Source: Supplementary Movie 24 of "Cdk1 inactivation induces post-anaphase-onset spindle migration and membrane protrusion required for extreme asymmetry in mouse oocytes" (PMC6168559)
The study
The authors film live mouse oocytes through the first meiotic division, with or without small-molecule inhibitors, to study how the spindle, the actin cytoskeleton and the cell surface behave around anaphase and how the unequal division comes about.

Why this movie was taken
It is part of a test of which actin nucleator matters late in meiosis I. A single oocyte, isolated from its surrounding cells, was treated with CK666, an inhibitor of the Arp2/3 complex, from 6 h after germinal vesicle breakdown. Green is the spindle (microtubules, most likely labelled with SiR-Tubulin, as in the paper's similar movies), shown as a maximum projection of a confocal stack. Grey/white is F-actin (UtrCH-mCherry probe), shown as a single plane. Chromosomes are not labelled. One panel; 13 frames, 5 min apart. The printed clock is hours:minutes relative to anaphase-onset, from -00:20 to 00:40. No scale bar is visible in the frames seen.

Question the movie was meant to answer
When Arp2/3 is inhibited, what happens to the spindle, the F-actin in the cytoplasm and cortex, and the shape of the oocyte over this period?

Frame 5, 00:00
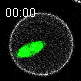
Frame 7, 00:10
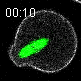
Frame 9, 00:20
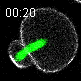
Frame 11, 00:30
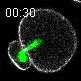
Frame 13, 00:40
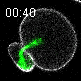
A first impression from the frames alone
Transient cytoplasmic F-actin rise starts at anaphase onset despite Arp2/3 inhibition. Seen: cytoplasmic UtrCH signal is flat to -00:05, steps up at 00:00 by roughly 15-20% (earlier notes), stays raised through spindle translocation and furrowing, and is back near baseline by about 00:35. It begins while the cell is still round, so the shape change cannot cause it. Known: untreated mouse oocytes show a similar rise. Inference: a formin-type nucleator switched by falling Cdk1 or APC/C activity builds it, and its decay fits the end of spindle movement. The nucleator is unlabelled and CK666 efficacy is not measured here.

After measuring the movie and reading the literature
Inner actin rises as the egg starts dividing
In one mouse egg treated with an Arp2/3 blocker, the actin signal averaged over its interior rises by about 15% as chromosome separation begins and fades about half an hour later, a rise that the source paper already measured in 19 treated eggs and explained.

The first reader saw the interior of a CK666-treated mouse oocyte brighten in the F-actin channel at anaphase-onset and fade half an hour later. Averaged over all cortex-free cytoplasm, this is right: the signal is flat until -5 min, steps up 17-20% at 00:00 while the cell is still round, averages 14% [10, 20] above baseline through 25 min, and is at baseline by 35 min. Background, section area and far cortex do not step up with it, and the step is present deep in the cell.

The regional claim holds less well. Behind the inner spindle pole the step is clear (+17% [7, 27]), but the following frames are within noise, and the signal ends 16% below baseline; the flanks stay high, perhaps through furrow actin. Two of five fixed regions show no clear step. The display has 17 levels with about 30% of pixels clipped to black. I therefore call the observation partly confirmed: the onset is sound, the plateau is not uniform.

Four of five other movies show a rise: control (Movie 21), flavopiridol (22), and two untreated oocytes (6 and, weakly, 25). It can begin 5 min before the 00:00 mark (Movies 21 and 25) and be over within about 10 min (Movie 6). Cytochalasin D (Movie 23) shows none. Only one CK666 oocyte can be opened.

The reader inferred a formin-type nucleator released by falling Cdk1 or APC/C activity. The movie cannot test this; the paper does. SMI-FH2 prevented the spike and CK666 did not. Fig. 5c plots it for 19 CK666 oocytes, and Fig. 5d is this very oocyte. Flavopiridol alone raises cytoplasmic F-actin. Fig. 5e shows that CK666 altered the cortex, a functional effect, not an assay of the complex.

Two points stay open. SMIFH2 also inhibits myosin 2, though the rise survives Y-27632. And in this oocyte the cortex dims a little as the interior brightens, with little change in the whole-section mean at the step, so probe transfer may contribute; in Movies 21 and 22 the whole-section mean clearly rises.

The nearest paper outside the source, PMC7341875, sees the rise in mock-depleted oocytes with the same probe. Verdict: a real event that the movie was made to show, fully reported in the source paper; nothing is left as new.

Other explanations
1. Probe moving from cortex to cytoplasm with little net polymerisation (15% as a main cause in this oocyte). For: at 00:00 the cortex band is 38.3 against about 41.6 before, and the whole-section mean rises only from about 27.2 to 28.5, near its frame-to-frame scatter. Against: the whole-section mean rises about 20% in Movie 21 and about 30% in Movie 22 before the furrow closes, so there it is not only a transfer within the plane. Free and bound probe cannot be told apart.

2. Focus, laser or display change (5%). Against: background, area and far cortex do not step up; green in the same box is flat at the step in Movie 6. For: one plane, clipped display; later signal behind the pole sinks below baseline, which bleaching or focus drift could cause.

3. Residual Arp2/3 activity (10%). For: one dose, no direct assay. Against: Fig. 5e shows an effect; SMI-FH2 blocks the rise.

4. Shape change or furrow actin. Unlikely for the step (under 5%): the cell is round and the spindle masked. Likely to add to the later plateau: shallow masks and flanks stay high.

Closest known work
PMC6168559 (source, opened): same observation, drug, oocyte and mechanism. Nothing is left as new.

PMC7341875 (opened): same probe and method; UtrCH-mCherry rises sharply within minutes of anaphase-onset and stays up over 30 min in mock-depleted oocytes. Differs: no CK666 passage came up in my search inside it.

PMC8121067 (opened): SMIFH2 also inhibits myosin 2; a caveat on the formin step, not oocyte work.

PMC4383420 and PMC3128265 (not opened; openings seen): formin and Spire roles in mouse oocyte division; no anaphase time course in those openings.

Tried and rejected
A first mask included furrow cortex late. A second leaked outside the cell in Movies 21 and 22, whose display background is about 9-11 levels; those values were replaced. The automatic mask in Movie 25 caught furrow actin, so a fixed cortex-free box was used. Late Movie 22 values (35 min on) may include furrow actin and are not used. Green signal in Movie 24 cytoplasm is clipped near zero and cannot serve as an internal control. My earlier wording that the rise is throughout the interior was dropped after the regional test.

